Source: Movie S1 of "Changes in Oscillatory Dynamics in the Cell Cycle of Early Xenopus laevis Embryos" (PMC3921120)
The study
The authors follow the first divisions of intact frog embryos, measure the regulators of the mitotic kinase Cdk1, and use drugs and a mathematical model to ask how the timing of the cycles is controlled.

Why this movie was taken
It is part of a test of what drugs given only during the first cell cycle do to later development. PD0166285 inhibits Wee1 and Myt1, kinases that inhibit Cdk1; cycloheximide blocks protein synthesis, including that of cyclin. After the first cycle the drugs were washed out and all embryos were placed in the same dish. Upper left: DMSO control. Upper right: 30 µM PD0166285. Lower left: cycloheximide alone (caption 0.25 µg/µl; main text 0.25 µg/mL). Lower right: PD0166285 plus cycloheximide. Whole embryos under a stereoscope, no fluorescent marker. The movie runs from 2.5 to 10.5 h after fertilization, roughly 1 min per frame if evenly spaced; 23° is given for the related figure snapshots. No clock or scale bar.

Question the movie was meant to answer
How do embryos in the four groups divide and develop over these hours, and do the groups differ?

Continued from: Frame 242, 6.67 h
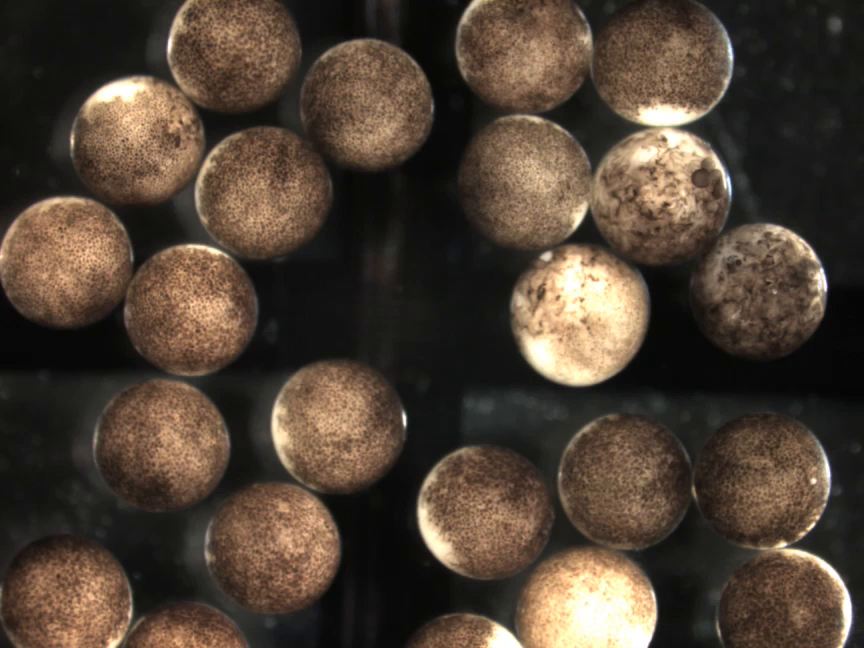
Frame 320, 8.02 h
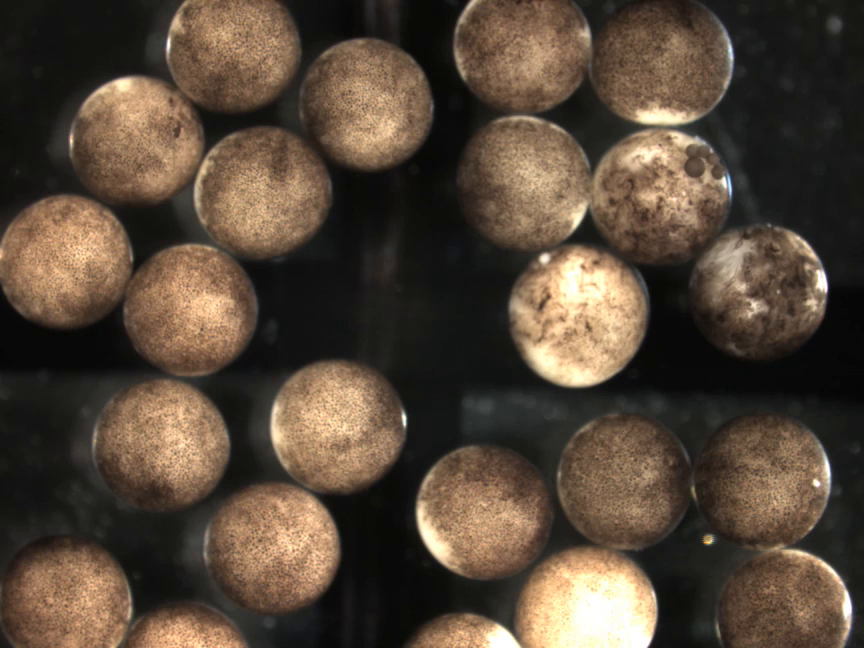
The normally developing embryos are still subdividing, but more slowly and out of step. Between 6.67 and 8.02 h their dark spots become a finer, more even stipple, a smaller change than the halving seen over the previous hour. Both cycloheximide-treated groups show one last faint, drawn-out burst of division near 7.05 h, about 30–34 minutes after the one before, against 23–24 minutes earlier; only some controls show a trace of it, and no shared burst is evident later. That fits the midblastula transition, when in other work Chk1 and Wee1 restrain Cdk1 again and cycles lengthen and lose synchrony. Cells this small are barely resolved, so fading of the rhythm could partly be a limit of the view. Controls, cycloheximide, double-treated and regular PD0166285 embryos look alike.

The three faulty PD0166285 embryos worsen. The darkest opens pale, streaked areas between masses of pigment, probably as its cortex tears or pulls apart. The rounded dark bodies on its neighbour stand out as a cluster of about four, perhaps extruded cells or cytoplasmic blebs. The palest stays blotchy. None shows the strong pigment pulsing seen before about 6 h, so cortical cycling has weakened or stopped.

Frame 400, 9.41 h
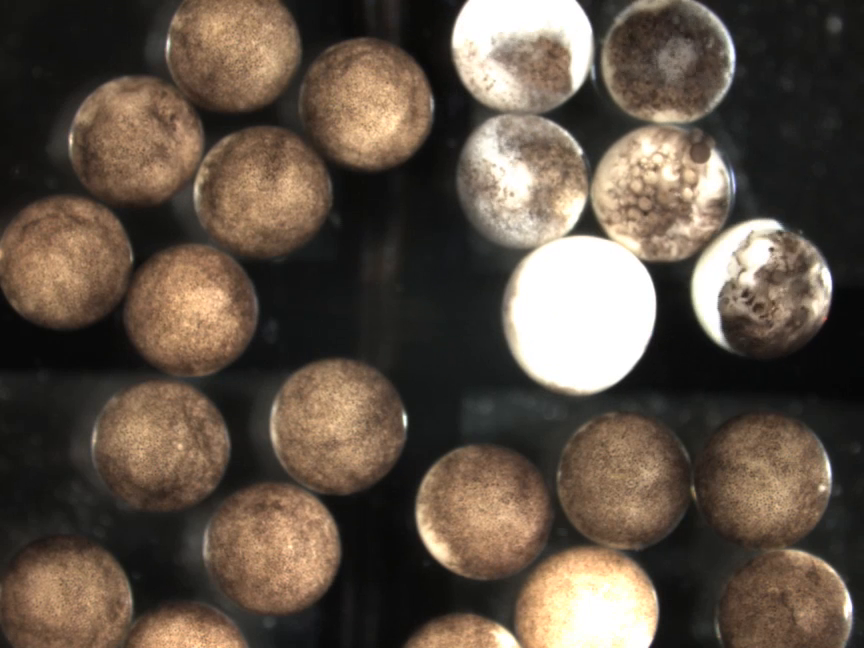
All six PD0166285 embryos break down during this interval, while the controls, cycloheximide and double-treated embryos keep intact, finer-celled surfaces. The earlier healthy look of the regular PD0166285 embryos was therefore misleading. One grows mottled from about 8.3 h and whitens on one side by 8.8 h; a second shows a grey patch by 8.8 h and abruptly loses most of its cover from 9.36 h; the third develops a pale central patch from about 9.2 h.

The palest embryo shrinks from a clear rim by 8.4 h, whitens from one side from about 8.65 h, then turns wholly white within two minutes at about 9.12 h and widens by about a tenth over the next few minutes. The darkest opens pale gaps and exposes a white crescent at 9.41 h. Their pigmented layer probably ruptures or retracts from yolky material, though rolling could contribute. Their neighbour bears loose, rounded bodies from about 9.0 h, probably cells losing adhesion.

In other work, frog embryos with damaged or unreplicated DNA cleave on without checkpoints and die by apoptosis around gastrulation, losing cell attachment (PMC2176066), and dissociated embryos lyse osmotically in dilute medium (PMC2733083). Chromosome damage from premature first mitosis could explain this delayed collapse. Survival of the double-treated embryos argues against simple PD0166285 toxicity and favours mistimed mitosis.

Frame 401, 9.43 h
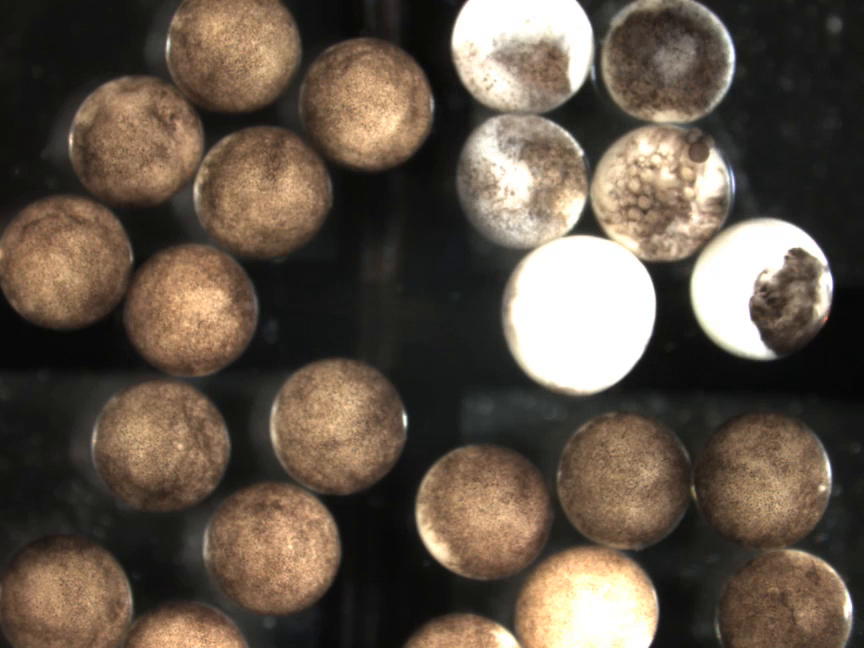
The darkest PD0166285 embryo is collapsing within about a minute. Its pigmented cover, which spanned most of the visible surface, is reduced to a compact, ragged island on one flank, and white material, probably yolk-rich, takes over the rest. The cover also retreats from an edge of the embryo it had reached, and most of its pale openings close up or disappear. That fits a contractile sheet recoiling after its margin tears. Yolk leaking from lysed cells and flooding over the pigment would look similar, and rolling could add to the shift. The speed favours mechanical rupture over gradual cell-by-cell loss. The embryo's outline stays round, so the vitelline envelope probably still holds the contents.

The neighbour keeps its loose, rounded bodies, and the other PD0166285 embryos barely change, so each one ruptures on its own schedule. Control, cycloheximide and double-treated embryos remain intact, so the collapse is still confined to PD0166285 alone.

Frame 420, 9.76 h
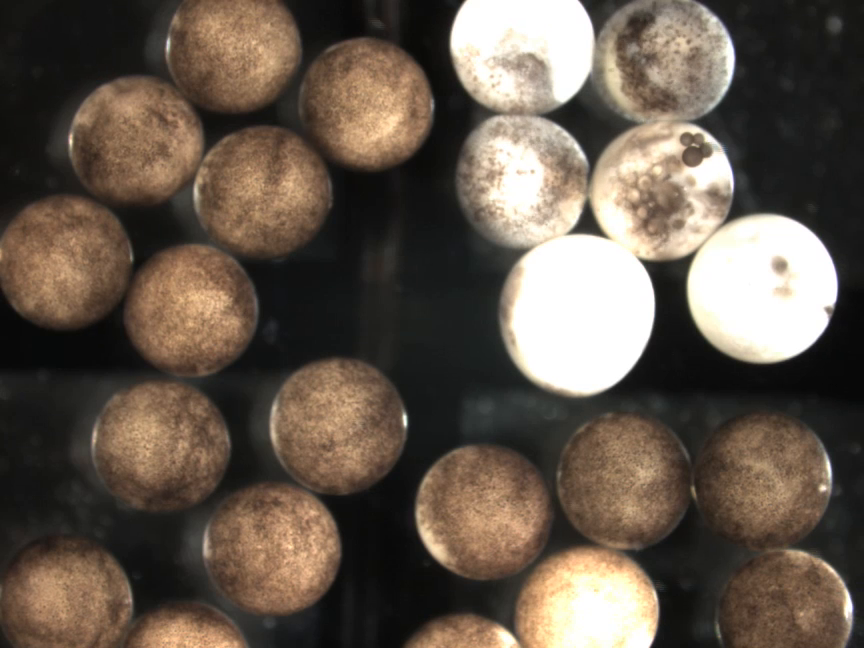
The ruptured PD0166285 embryo finishes losing its pigmented cover within about six minutes. Its dark island narrows to a wedge at the rim by 9.48 h as a rounded white lobe pushes across it, and only a speck remains at 9.53 h. This weakens my earlier preference for recoil: fluid, yolk-rich material from lysed cells is probably flooding over the pigment. The embryo also swells slightly, toward the size of its fully white neighbour, perhaps as yolk fills the space beneath the vitelline envelope. In other work, frog eggs dying by necrosis likewise whiten and enlarge (PMC11121189). Dark spots that later appear on the white surface are probably cells or debris drifting in it.

The embryo with loose bodies changes more slowly. A cluster of about four dark bodies comes clear of its pigmented rim by about 9.60 h, while most pale bodies persist until about 9.70 h and only then begin to fade as the surface around them pales, fitting lost adhesion followed by lysis. In one once-regular embryo the pale central patch widens until dense pigment is left only as a crescent near one margin; in the other two, pigment thins more gradually.

Control, cycloheximide and double-treated embryos stay intact. From this animal view, gastrulation movements cannot be judged.

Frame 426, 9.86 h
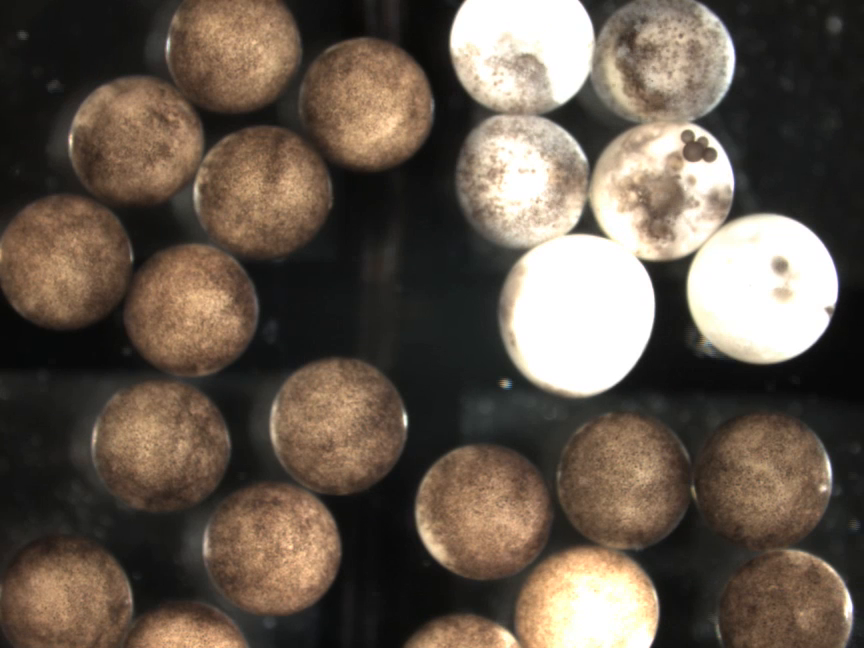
The PD0166285 embryo with loose, rounded bodies keeps disintegrating, now over minutes rather than in one abrupt rupture. Many of the pale bodies around its centre shrink from view, mostly by about 9.82 h, leaving ragged pigment around one large, smooth, rounded body that was already there. The vanished ones are probably dissociated cells or blebs that lyse one by one, leaving pigment behind, although sinking into the cloudy yolk would also hide them. The cluster of four dark bodies lasts: its members stay round while shifting slightly apart, so they are probably still membrane-bound but only weakly attached to one another.

In one once-regular embryo, the remaining crescent of dense pigment begins to thin and turn patchy, fitting gradual loss of adhesion in its surface layer. The other PD0166285 embryos barely change, including the two white ones, whose whitening looks complete.

Control, cycloheximide and double-treated embryos keep intact, finely stippled surfaces, so breakdown remains specific to PD0166285 alone, again arguing against simple drug toxicity.

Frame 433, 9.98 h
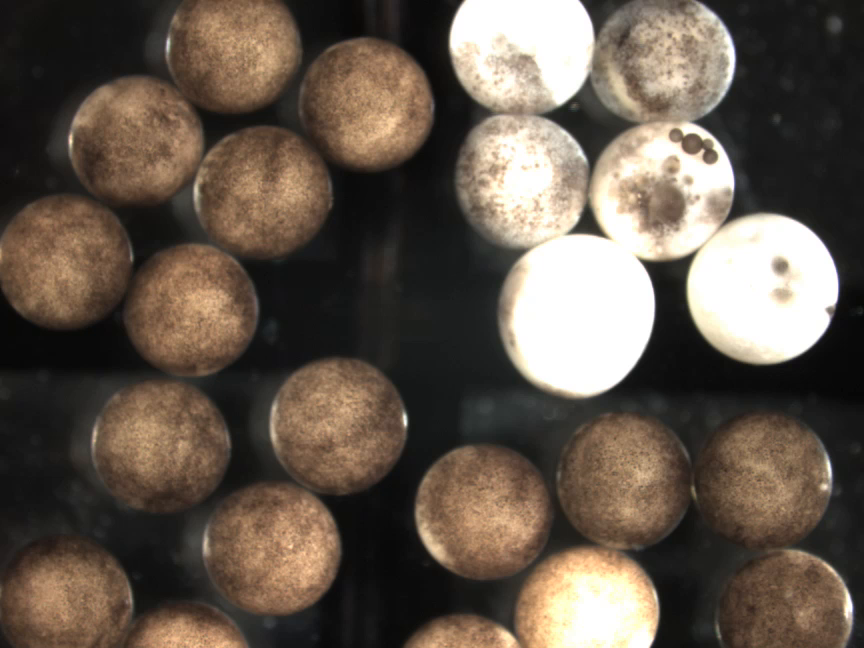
The PD0166285 embryo with loose bodies goes on losing material from around its centre. The smooth, rounded dark body there stands out more sharply over the first few minutes as the ragged pigment below it fades, and small round bodies become visible nearby. It is probably a large cell or cytoplasmic fragment kept round by surface tension after its neighbours detached, although a viscous droplet floating in released yolk could look the same. Its persistence while bodies around it vanish suggests that fragments lyse independently rather than together. The four dark bodies loosen from a compact cluster into a short row near the rim without bursting, so they still touch but adhere weakly.

One once-regular embryo continues to deteriorate: its dense crescent of pigment narrows and breaks into speckles beside the pale strip at its margin, probably where surface cells have separated. The white embryos, controls, cycloheximide and double-treated embryos do not visibly change.

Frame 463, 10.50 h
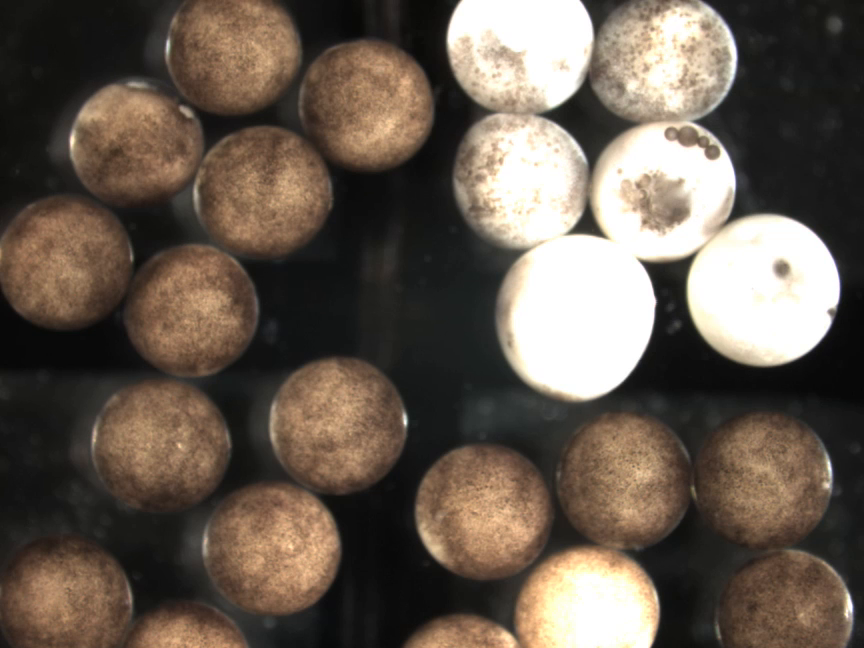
The PD0166285 embryos reach the end of their breakdown: none of the six keeps an intact pigmented surface at 10.5 h. Most of the change comes before 10.17 h. By then one once-regular embryo has lost its dense pigmented mass and pale crescent to scattered spots, probably as dissociating surface cells lyse or disperse, and one white embryo has lost one of its two dark spots. In the embryo with loose bodies, the smooth, rounded body flattens into the ragged patch around it and its small neighbours gradually vanish, fitting a cell or droplet that collapses or bursts. The row of four dark bodies persists, so they are probably still membrane-bound.

Control, cycloheximide and double-treated embryos stay intact, although one control shows a clear, glinting rim at its edge from about 10.3 h, perhaps its envelope standing off the surface. Within this movie, lethality thus follows PD0166285 alone, and cycloheximide rescue supports mistimed first mitosis, not general toxicity, as the cause.

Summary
Early frog embryos divide without growth: cyclin synthesis activates Cdk1, cyclin destruction ends mitosis, and furrows follow. At 2.50 h controls were at about 16 cells and cycloheximide embryos at about 8. The fifth cleavage came at about 2.66–2.74 h in most PD0166285 embryos, 2.74–2.86 h in controls, mostly 2.88–2.95 h in double-treated and 2.97–3.02 h in cycloheximide embryos. Afterwards the groups kept different time until about 5.6 h: about 20–21 minutes per cycle in regular PD0166285 embryos, 21–22 in controls, 23–24 in both cycloheximide-treated groups. By the twelfth cleavage the PD0166285 lead was about 15 minutes and both treated groups lagged about 20. After 6 h bursts of division spread out and weakened, as expected at the midblastula transition.

Three of six PD0166285 embryos partitioned irregularly from the start, and by 4.25 h their surfaces were torn mosaics. All others became fine-celled blastulae. PD0166285 embryos began to mottle or whiten at about 8.3–8.8 h; all six were breaking down by 9.4 h, and by 10.50 h none kept an intact surface, while the other groups stayed intact.

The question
The movie answers clearly that the groups differ in outcome: PD0166285 alone is followed by collapse, and cycloheximide given with it prevents this (9.41 and 10.50 h). It also shows early timing offsets (2.59–3.07 h), lasting differences in cycle length, and irregular cleavage in half of the PD0166285 embryos (2.50–4.25 h). Rescue argues against simple toxicity and favours a first mitosis begun too early.

It answers the cause only partly. First mitosis precedes the movie, and chromosomes, Cdk1 activity and cell death markers are not seen. Later cycles also differed, so effects outside the first cycle, such as leftover drug, are not excluded. Groups are small, occupy different parts of the dish, and include embryos cut off by the frame. After about 7 h cells are too small to time divisions, and gastrulation cannot be judged from this view.

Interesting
1. Pigment in all three faulty PD0166285 embryos clumps and loosens every 22–24 minutes between about 4 and 6 h, then quiets as the other embryos' cleavages lose step. The Cdk1 clock may drive the cortex despite poor partitioning. I am confident of the rhythm, less of its cause. Imaging a Cdk1 sensor beside cortical motion, with and without a Cdk1 inhibitor, would test it.

2. Cycloheximide embryos lag further with every cycle, and double-treated embryos drift from near-control timing to the same lag. Residual cycloheximide may slow cyclin synthesis. The drift is clear; the cause is a guess, because about 1 °C could do the same (PMC12394406). Longer washes, swapped positions and a thermometer in each corner would test it.

3. Regular and faulty PD0166285 embryos collapse within about an hour of each other, around gastrulation, when embryos with damaged DNA die by apoptosis in other work (PMC2176066). Fully white embryos then widen by about a tenth, perhaps as water enters through failed membranes. Shared timing and widening are clear; the mechanism is a guess. Chromosome counts at the 2–8-cell stage, caspase inhibition, changed medium osmolarity and singly housed embryos would test it.

